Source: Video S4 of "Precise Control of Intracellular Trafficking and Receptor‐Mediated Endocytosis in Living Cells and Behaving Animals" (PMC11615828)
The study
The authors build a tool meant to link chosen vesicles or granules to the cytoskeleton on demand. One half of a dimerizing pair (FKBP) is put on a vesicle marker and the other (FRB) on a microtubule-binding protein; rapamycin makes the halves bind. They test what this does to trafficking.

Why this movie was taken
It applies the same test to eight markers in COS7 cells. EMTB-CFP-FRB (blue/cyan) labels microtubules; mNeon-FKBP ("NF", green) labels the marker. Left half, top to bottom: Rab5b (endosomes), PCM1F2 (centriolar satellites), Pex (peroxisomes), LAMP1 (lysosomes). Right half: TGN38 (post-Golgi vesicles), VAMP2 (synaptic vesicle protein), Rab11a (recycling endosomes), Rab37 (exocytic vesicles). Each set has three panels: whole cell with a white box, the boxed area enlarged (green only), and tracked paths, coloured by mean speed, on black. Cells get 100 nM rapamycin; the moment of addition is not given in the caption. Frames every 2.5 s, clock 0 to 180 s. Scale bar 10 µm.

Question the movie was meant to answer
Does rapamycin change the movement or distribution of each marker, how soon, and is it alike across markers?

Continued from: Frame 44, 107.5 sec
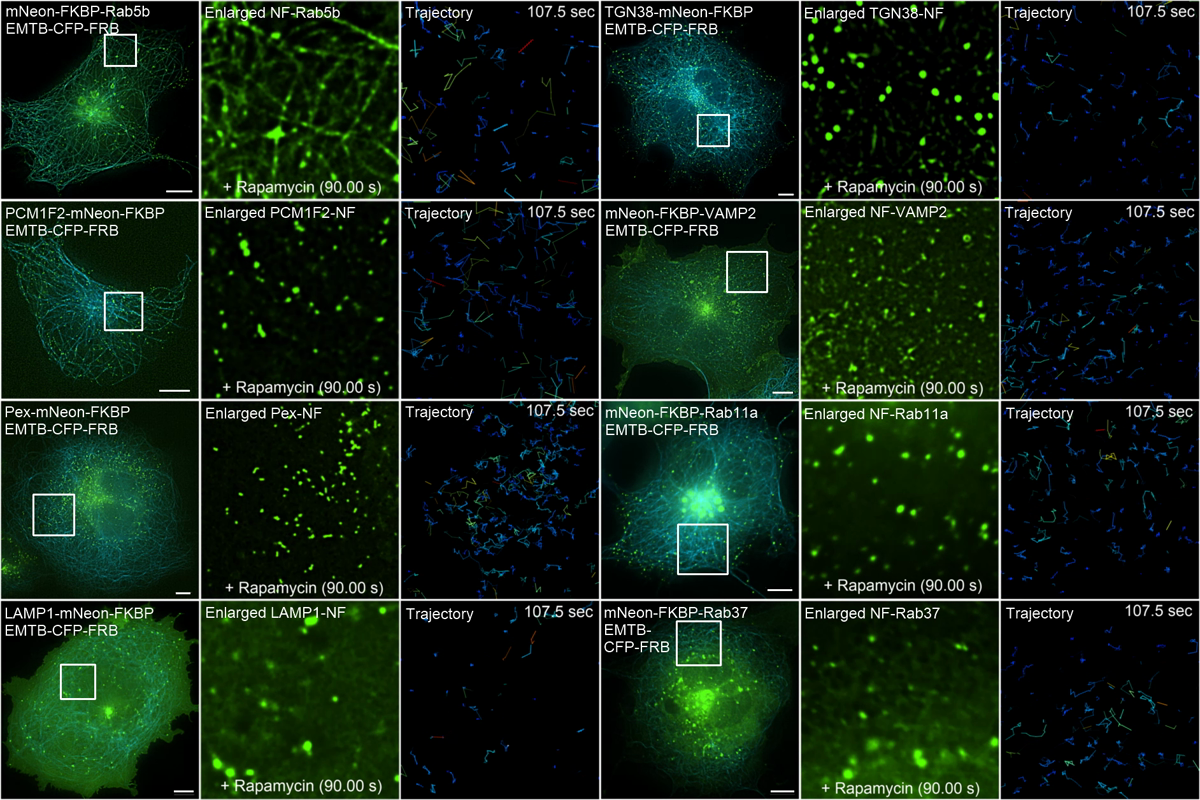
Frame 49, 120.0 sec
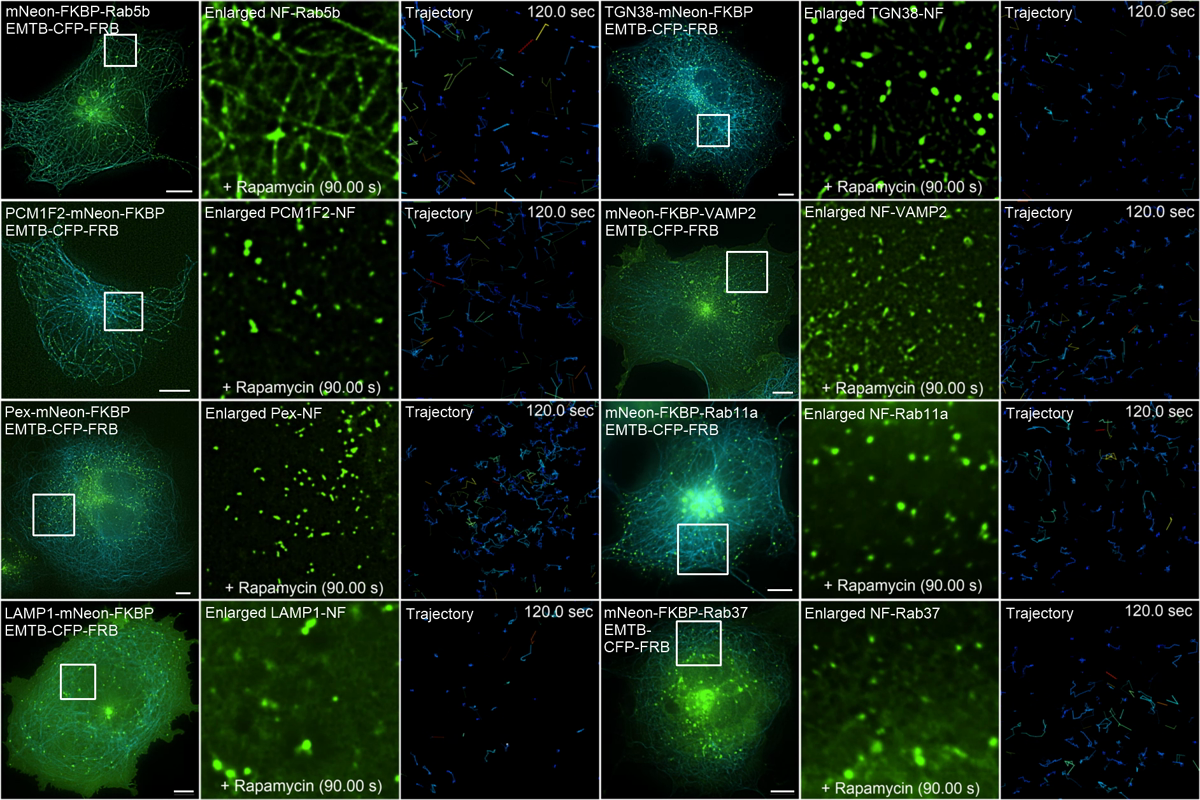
Rab11a carriers now stop, 20 to 30 s after rapamycin and later than most other cargo. About a quarter of their puncta kept their place over 10 s at 100 s, but by 110 to 120 s 70% or more do. Their panel still shows round puncta in an even haze, so the carriers are being held before any filament pattern is plain. Later arrival or lower expression in this cell could explain the lag.

Rab5b's capture is close to a plateau: its filament network barely changes from 107.5 to 120 s, although the haze between filaments keeps dimming a little as free Rab5b is used up or bleached. The large endosome stays in place with an angular outline, whereas before rapamycin it could change shape within 2.5 s, which strengthens the case for tethering at several points.

TGN38 and VAMP2 puncta remain locked in position. Both span the membrane and lack a normal cytosolic pool, so their capture need not paint whole filaments, but TGN38's dim streaks stay fixed and some VAMP2 puncta sit in short lines. Peroxisome steps are down to about 0.1 µm. Most PCM1F2 satellites hold still; the joined pair keeps its length of about 1 µm but creeps about 0.6 µm, so capture does not forbid slow movement. Rab37 is still the least affected.

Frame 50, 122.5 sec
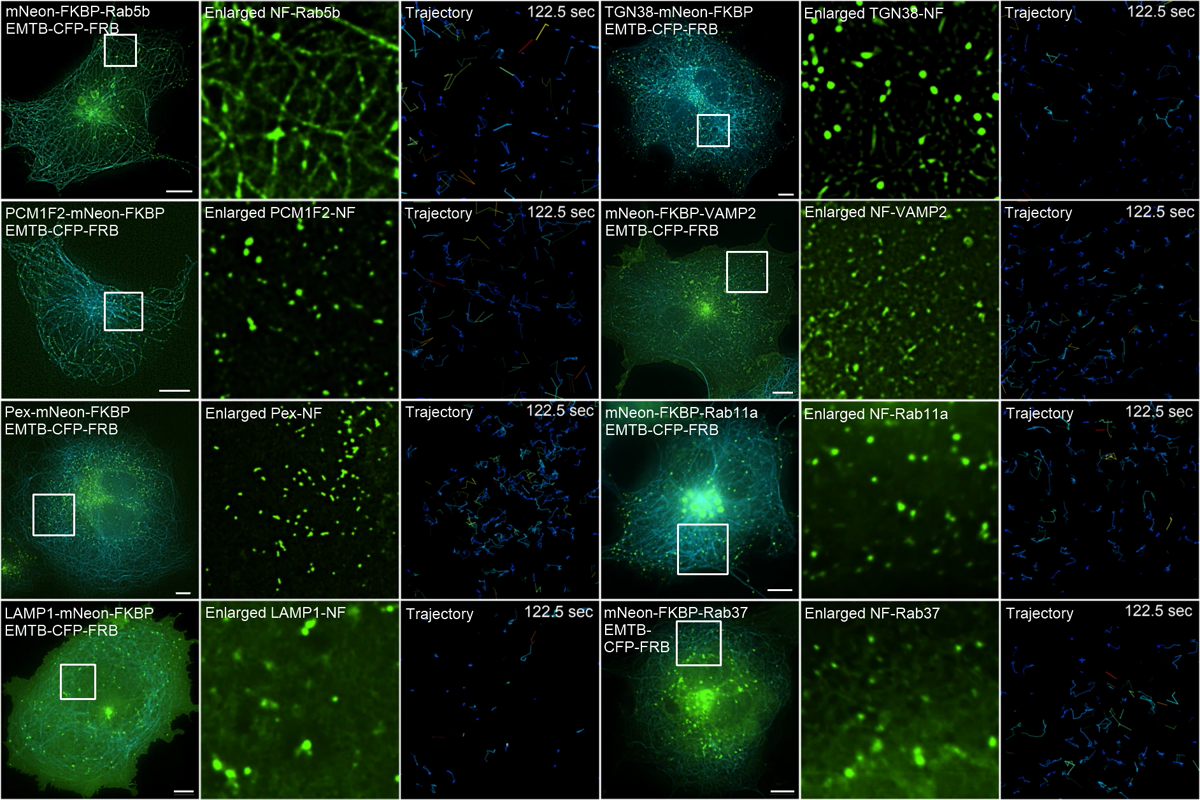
The arrested cargoes stay arrested, and none visibly redistributes in these 2.5 s. Rab5b's filament network and the large angular endosome look the same as at 120 s, which fits the proposed plateau. The rapamycin label has gone from the display, but nothing suggests that the drug was washed out, and the unchanged Rab5b filaments show that its bonds to EMTB are holding.

Even this single step now differs from the baseline. TGN38 puncta are practically stationary, VAMP2 and PCM1F2 puncta typically shift less than 0.1 µm where they used to shift 0.15 to 0.2 µm, and peroxisomes shift about 0.1 µm instead of 0.4 µm. The Rab11a panel also changes less than in any interval before the drug, with its close pairs keeping their spacing, although its individual steps were already small. The small VAMP2 ring stays in place. This is what anchoring should produce. Rab5b has the fullest filament pattern, TGN38 has short fixed streaks, and Rab11a and VAMP2 show no network.

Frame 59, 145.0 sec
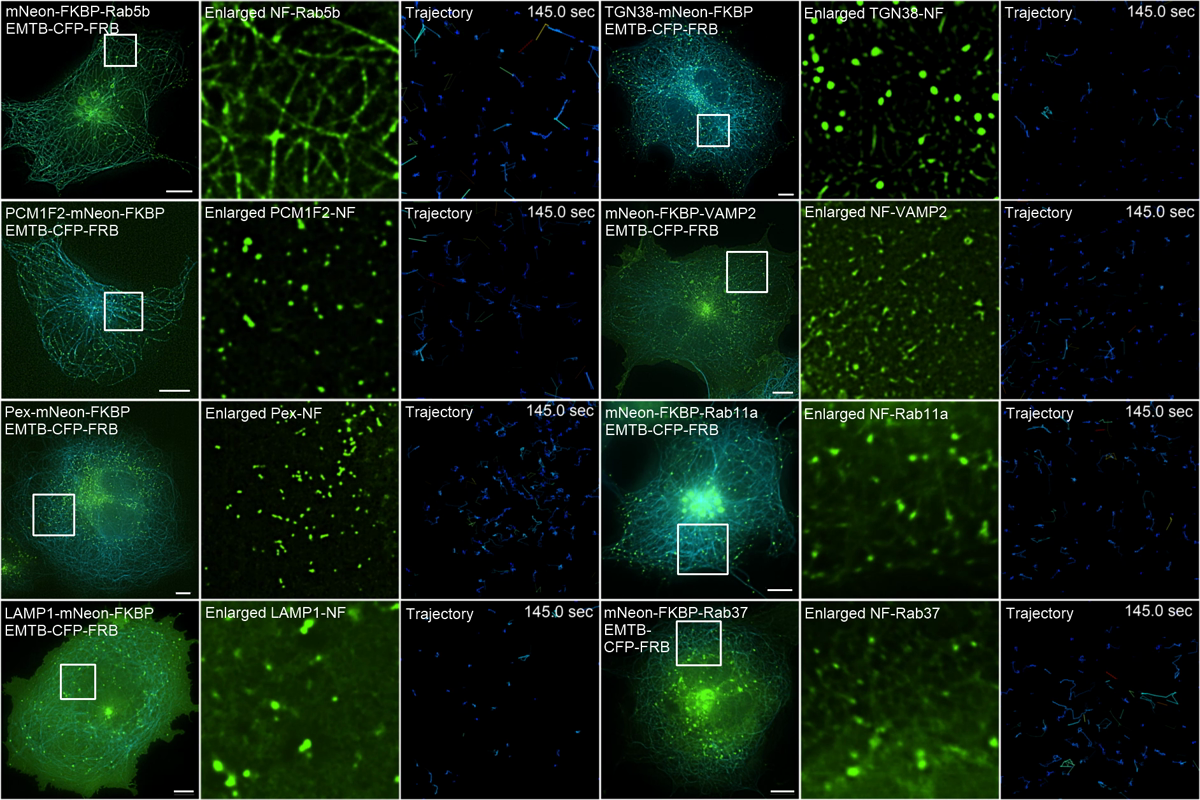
Rab11a, already stationary, now visibly joins the microtubules. From about 125 s its even haze breaks into streaks, and by 145 s many puncta have lost their round outline and gained short tails. Over 80% of puncta keep their place for 10 s. The EMTB image in this cell does not sharpen, so a focus change is unlikely. Rab11a can cycle through the cytosol, so rapamycin is probably moving its free pool onto EMTB some 30 s later than it did Rab5b's; different expression levels or drug arrival in separate cells could explain the lag.

Rab37 begins a weaker change. Its haze had a meshed texture from the start, but from about 130 s thin, straighter strands stand out from it. Its carriers remain the most mobile of the set, with only about half in place over 10 s.

Rab5b's network and its angular endosome persist. Most Rab5b paths are slow, but one lengthens into a bent path, so arrest is incomplete or tracking is mislinked. PCM1F2 satellites mostly hold position, and the joined pair has become a straight rod about 1.1 µm long. TGN38, VAMP2 and peroxisome tracks are short because the particles themselves remain nearly still, not only because old paths fade. LAMP1 lysosomes stay put without redistributing.

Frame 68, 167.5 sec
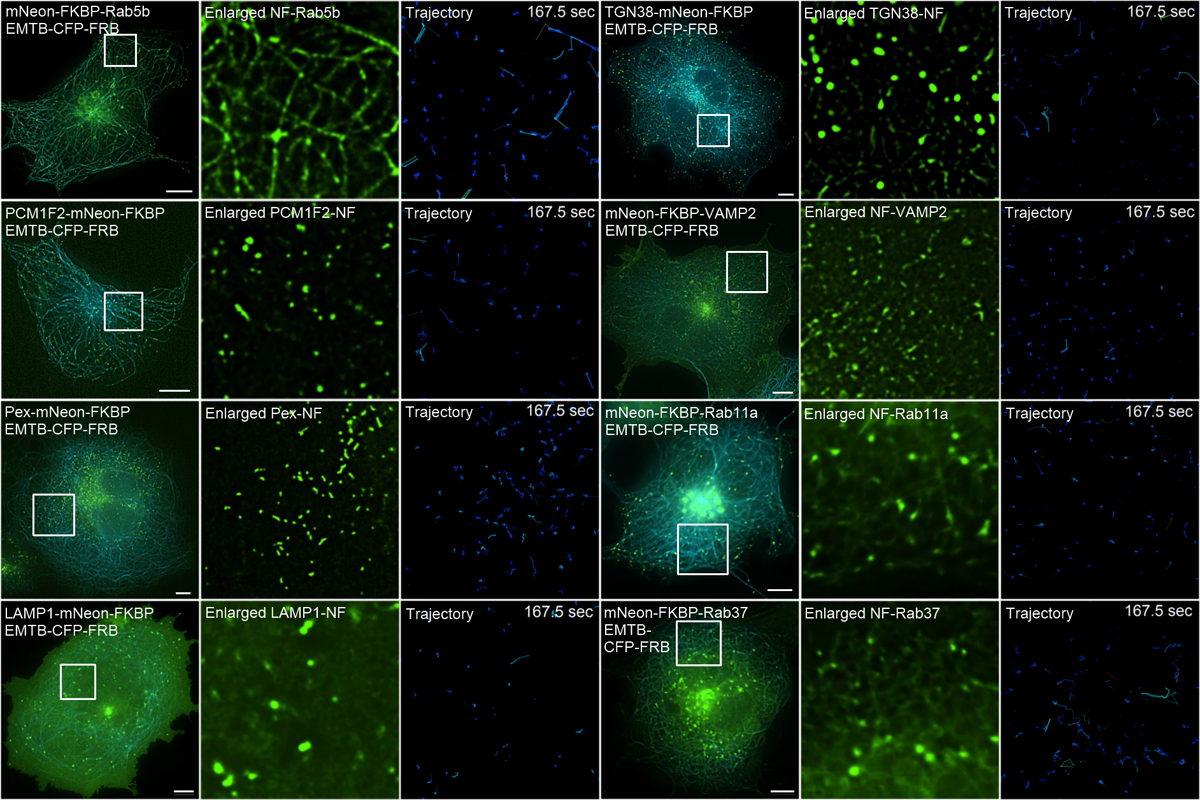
Anchoring now covers nearly all the cargo, and the maps catch up with what the vesicles have done for the last minute. Peroxisomes keep their arrangement through 167.5 s, and their tangled paths have shrunk to short dashes, but they had slowed by about 100 to 110 s; the older tangles have only now faded from the map. Peroxisomal membrane has no obvious filament-painting pool, so arrest without redistribution is what tethering should look like.

Rab11a capture deepens: its strands strengthen, and over 90% of its puncta keep their place for 10 s. Rab37's strands have sharpened into thin filaments that stand out from its earlier mesh, yet several carriers near the cell body still move and keep longer tracks. Dim TGN38 carriers remain short curved streaks, perhaps because they are drawn out along microtubules.

The joined PCM1F2 pair lengthens from 1.1 to 1.4 µm and creeps about 0.7 µm along its own axis, while most other satellites stay put. Satellites may be zippering onto one filament, or a motor may be stretching a tethered cluster. Rab5b remains at its plateau. LAMP1 lysosomes also largely hold position; the lack of filaments in their panel does not argue against capture, because LAMP1 spans the membrane.

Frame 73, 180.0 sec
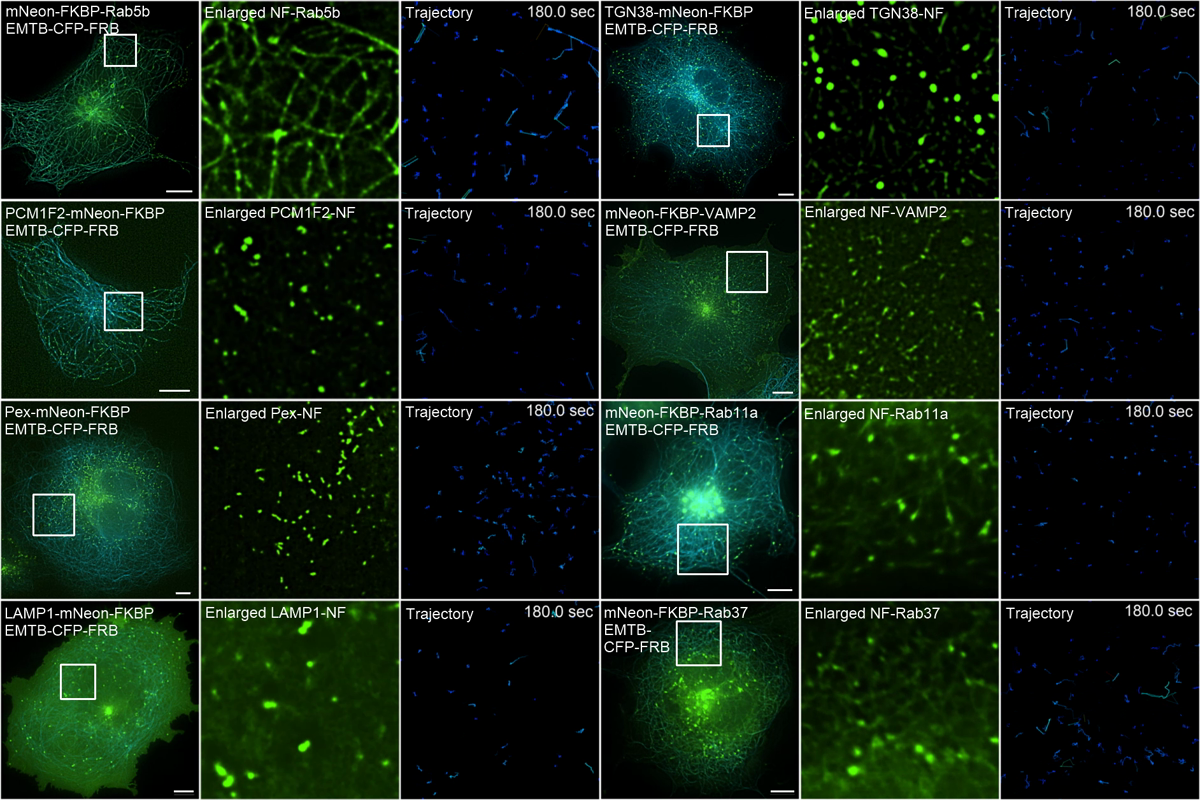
Most cargoes remain restrained through 180 s, without a further clear redistribution. Rab5b's filament network and its angular endosome persist, so its capture has held for about 80 s. Peroxisomes keep their arrangement and add only short paths, and TGN38 and VAMP2 puncta mostly stay in place. Rab11a is the most completely stopped, with about 95% of puncta in place over 10 s, and its streaks and Rab37's thin filaments remain.

The PCM1F2 rod stays about 1.4 µm long and nearly stationary, bending at one end where a bead sits slightly apart. That keeps the idea of satellites strung along one filament open, but the loose end suggests that not all of them are held equally. LAMP1 lysosomes still change outline locally, yet most hold position and their tracks are short, so they too look restrained.

Rapamycin therefore appears to restrain every marker, but not alike. TGN38 stops within one or two frames, Rab5b and VAMP2 within 5 to 10 s, peroxisomes and satellites over 10 to 20 s, and Rab11a only after 20 to 30 s; Rab37 responds weakest. Rab5b, and later Rab11a and Rab37, also spread onto filaments. LAMP1's slow baseline leaves it less certain, and this movie has no vehicle control.

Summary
COS7 motors carry cargo along microtubules, in which EMTB-FRB is embedded. Rapamycin joins FKBP on the cargo to this lattice, creating a passive anchor. From 0 to 90 s, cargoes mixed confined jiggling with fast runs: one large Rab5b endosome jumped about 1.8 µm in 2.5 s, PCM1F2 satellites took long steps, and peroxisomes moved most, about 0.4 µm per frame. Rapamycin was added at 90 s. TGN38 carriers froze within one or two frames, and many dim ones became short fixed streaks. Rab5b showed lines by 95 s and a filament network by 100 s, probably as its free pool bound EMTB, and VAMP2 puncta stopped at about the same time. Peroxisomes and satellites slowed over 10 to 20 s. Rab11a carriers moved freely until about 105 s, stopped by 110 to 120 s, and joined filaments from about 125 s. Rab37 gained thin filaments from about 130 s but kept some moving carriers. The bright perinuclear Rab5b and Rab11a clusters remained, as expected if EMTB holds cargo without carrying it.

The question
Yes, rapamycin changes movement in every set, but not alike. The share of puncta still within 0.25 µm after 10 s rises from about 43% to 80% for TGN38, 28% to 80% for VAMP2, 27% to 80% for PCM1F2, 36% to over 90% for Rab11a and 10% to 60% for peroxisomes; Rab37 gains least (31% to about 60%). The track maps lag, because old paths fade slowly. Distribution changes mainly in the Rabs: Rab5b fills filaments within 10 s, Rab11a and Rab37 after 35 to 40 s; TGN38 gains streaks, and the others mostly just stop. LAMP1 rises from about 50% to 75%, but few lysosomes are tracked and they were settling before the drug. A separate LAMP1 movie from the paper, also dosed at 90 s, shows the same loss of motion in more lysosomes. Each marker here has one cell and no control, but the paper's control movie, lacking either dimerizer or FKBP, shows LAMP1 and TGN38 moving without slowing for 160 s.

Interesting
1. Related Rabs are captured at different times: Rab5b within 10 s, Rab11a after 20 to 30 s, Rab37 later and weakly. Rab11a carriers also stop before their haze turns into streaks, so vesicle arrest need not wait for the free pool. Membrane exchange, expression or drug arrival could explain the lag. Confidence is high for the lag in these cells, low for the cause. Co-expressing two Rabs in one cell, with FRAP and membrane-locked mutants, would test this.

2. The large Rab5b endosome jumped and switched between round and lobed before rapamycin, then stopped by 97.5 s with an angular outline where filaments meet. Several tethers may prevent motors from moving or reshaping it. Confidence is moderate, from one endosome. Faster, higher-resolution imaging with dynein or kinesin inhibition would show whether motors drove the earlier changes.

3. Some captured cargo still creeps. Two PCM1F2 satellites joined at 102.5 s into a rod that lengthened to 1.4 µm and moved about 1.7 µm between 112.5 and 167.5 s, and a few slow Rab5b tracks follow filaments that themselves shift by only about 0.2 µm. Motors may drag cargo as EMTB bonds exchange; a sliding microtubule in the PCM1F2 cell, or mislinked Rab5b beads, are also possible. Confidence is low. Tracking cargo with microtubule marks, and a tighter-binding anchor, would separate these.

